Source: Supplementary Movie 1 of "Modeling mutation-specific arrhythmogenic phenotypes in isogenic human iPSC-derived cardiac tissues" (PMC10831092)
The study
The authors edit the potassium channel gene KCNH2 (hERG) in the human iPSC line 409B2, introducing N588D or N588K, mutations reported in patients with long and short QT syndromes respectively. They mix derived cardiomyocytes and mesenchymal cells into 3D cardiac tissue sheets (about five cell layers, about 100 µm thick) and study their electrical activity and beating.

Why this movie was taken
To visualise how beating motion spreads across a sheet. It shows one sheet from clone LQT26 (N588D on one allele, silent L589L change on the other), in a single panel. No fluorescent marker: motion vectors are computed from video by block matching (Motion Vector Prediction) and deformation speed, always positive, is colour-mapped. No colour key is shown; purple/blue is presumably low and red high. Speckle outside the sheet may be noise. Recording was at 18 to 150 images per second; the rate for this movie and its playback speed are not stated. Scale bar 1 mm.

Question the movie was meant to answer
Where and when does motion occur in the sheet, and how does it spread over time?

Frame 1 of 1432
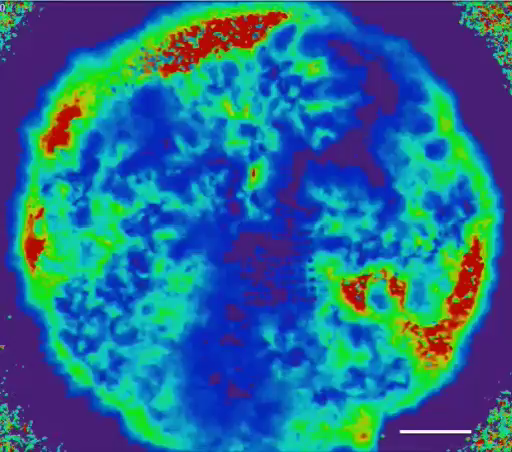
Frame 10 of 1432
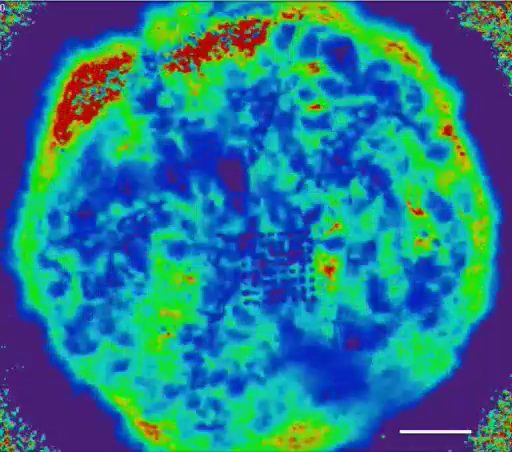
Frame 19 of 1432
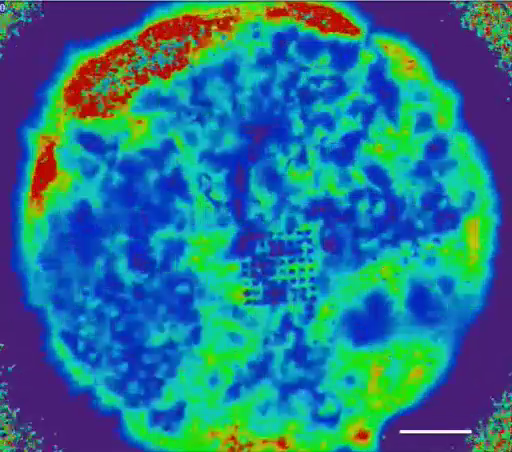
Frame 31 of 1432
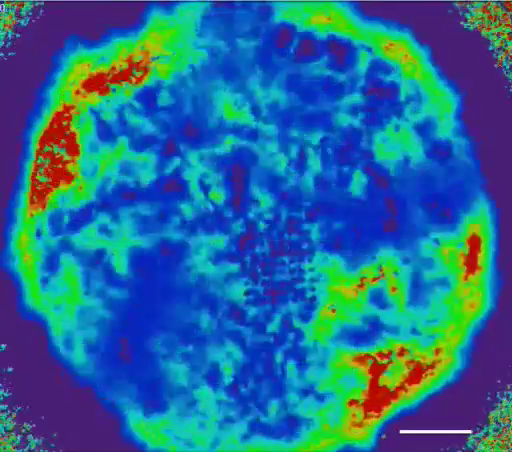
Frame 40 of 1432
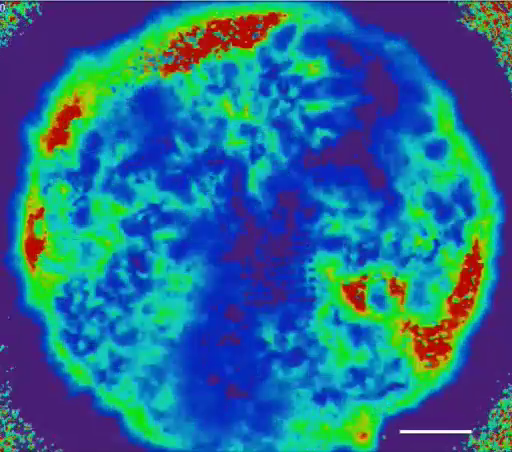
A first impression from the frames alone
Probable two-armed, same-handed rotation: two opposite quiet sectors turn half a circle per repeat and exchange places. Seen: two quiet sectors lie opposite each other and turn counterclockwise. They exchange places once per repeat (about 38 frames), and earlier notes found rim delays adding up to two repeats per turn, with timing turning around two places. Inference: if one repeat is one beat, the sheet carries two wave arms turning the same way. Established: a newly broken wave usually gives a counter-rotating pair, so two same-handed cores, or one obstacle carrying two waves, would be less common. Two arms would make each myocyte fire twice per rotation and leave less time to recover, which matters in tissue with probable slow repolarisation. The alternative is one wave seen in both contraction and relaxation, because speed has no sign.

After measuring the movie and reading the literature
Two waves may circle one heart-cell sheet
In one sheet of human stem-cell-derived heart tissue with a long-QT mutation, the motion map gains two full repeats per turn, which fits two waves chasing each other the same way, while a small central patch gives its larger response only every second repeat.

Does this sheet carry one rotating beat or two? The map shows speed without sign, so one wave could be counted twice, once as tissue shortens and once as it relaxes. The tests that would settle this, signed motion or an electrical record of this sheet, could not be run. What follows is from one sheet.

The rotation is real. The pattern repeats every 38.2 frames, and beat timing gains two repeats per counterclockwise turn in 37 of 37 repeats at three radii. Two lasting same-handed cores lie beside the electrode lattice, as the first reader said. But there is a third core of the same hand and one of opposite hand above the lattice, net +2. In the upper right the timing runs backwards, as if activity breaks out at the top and meets the circulating wave. It is not a simple two-core rotor.

Three measurements favour two arms. First, 87% of sites show two or more speed peaks inside each repeat, though 13% show one; a doublet is expected if a repeat holds contraction and relaxation, and the group's earlier paper calls such traces biphasic. Second, outside a small patch, odd and even repeats differ no more than random splits of the same repeats. One arm would need relaxation to mirror contraction closely; in a simple toy, a lobe 12% wider gives a 16% mismatch, where 8% is measured. Third, that patch, up-left of the lattice, gives its larger response every second repeat, which also shows that the alternation test can find a case. It held one parity for 5 repeats, swapped around frames 205-217, and held the other for 32. The rest of the sheet advanced normally. A patch locked to contraction could not do that; one following either of two arms could. But this is one event, and a cut of about one beat would escape my test.

I put two arms at 72% and one arm seen twice at 20%. The published LQT field-potential interval, about 0.54 s, does not decide, because the recording rate is not given. Why the patch alternates is untested.

The paper shows six stills of this movie and calls it arrhythmic propagation; the passages read say nothing about arm number, cores or the patch. Two waves circulating in human stem-cell heart rings are known (PMC7070090), so two arms are a new case of a known kind. The patch and its single swap are what may be new.

Deciding test: field potentials of this sheet. One spike per repeat means two arms; one per two repeats means one.

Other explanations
1. ONE ARM seen twice, in contraction and relaxation (two repeats = one beat). FOR: speed has no sign; an unsigned one-arm wave would also give winding 2; the patch has period two repeats; 13% of sites have one peak per repeat; near-mirror contraction and relaxation cannot be ruled out without signs. AGAINST: in a toy twitch each half-beat has one peak, and a relaxation lobe 12% wider than contraction gives a 16% mismatch (25% wider: 31%; 50% wider: 59%), while the sheet shows a median 8% that random splits also give. Near-mirror symmetry would be needed at nearly every site, including sub-peaks. The parity swap also speaks against it, if it is not a cut. The toy is simple and has no mechanical coupling. Likely 20%.

2. FOCAL or small re-entrant source near the top, slow one-way spread and a collision line. FOR: break-out near 95 deg, meeting near 45 deg. AGAINST on its own: winding stays 2 on continuous circles, with largest 10-degree delay 0.17-0.29 repeat at R 120-180 (0.42 at R 200, where amplitude is low). Likely 6% alone; it may coexist with two arms.

3. ARTEFACT. Loop: no, nearest matches between repeats are never identical (at least 10.5, against about 2 for true duplicates). Splice: an extra jump at frame 184 precedes the swap, and the patch keeps its old parity until about frame 208; steps from 193 to 226 outside the patch match typical steps of the same phase. A 14-frame cut would leave only about 0.018 repeat phase error and is not excluded. Likely 2% for the rotation, about 10% for the swap.

ELECTRICAL TIMING does not decide: the LQT arrhythmia trace in Supplementary Fig. 8d has an interval of about 0.54 s (my reading), implying about 25 images/s if a repeat is a beat and about 50 if half a beat; both lie in the stated 18-150 range, and the trace is not stated to be from this sheet.

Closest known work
NEAREST OPENED: PMC7070090 (passages), hiPSC cardiac tissue rings carrying zero to three circulating waves; two waves raise the beat rate (3.30 against 2.40 Hz on day 6), at about 2 cm/s. Same: more than one wave circulating in one human iPSC-derived tissue. Differs: moulded ring with a central pillar, calcium imaging, no mutation. Left as possibly new: a sheet without a moulded hole, net charge +2 over four fixed singularities, and a central alternating patch that changed parity once.
PMC5715012 (opened): same group's sheets and motion method; drug-induced spiral re-entry, anchored or meandering, with voltage dye. The passages read speak of one spiral centre and no arm number. Its figures and movies were not viewed.
PMC10604593 (passages): its reference list includes Bursac and Tung 2006, 'Formation of multi-wave functional reentries' in anisotropic cardiac monolayers; not available to open. 'Multiarm spirals in a two-dimensional cardiac substrate' is recalled from memory and was not found by search; a lead only.
Abstract openings only: PMC3732196 (multi-armed spirals in a model neuron network); PMC7031392 (model of circulating waves in rings).

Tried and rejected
- Phase from projecting single frames on the first harmonic gave backward steps; replaced by source-frame timing.
- The whole-sheet subharmonic (0.6-0.7% of main power) first looked like contraction/relaxation alternation. It comes mostly from the patch: with a box around it removed it is 0.33% against a 0.20% background, and odd/even splits then look like random splits. A weak alternation elsewhere is not excluded.
- Winding of the subharmonics and of the second harmonic is unstable and was not used.
- A loop was sought and not found; a splice at the swap was sought and not found, but the test is blind to a near-whole-beat cut.
- Movie rate against Supplementary Fig. 8d could not separate one arm from two.

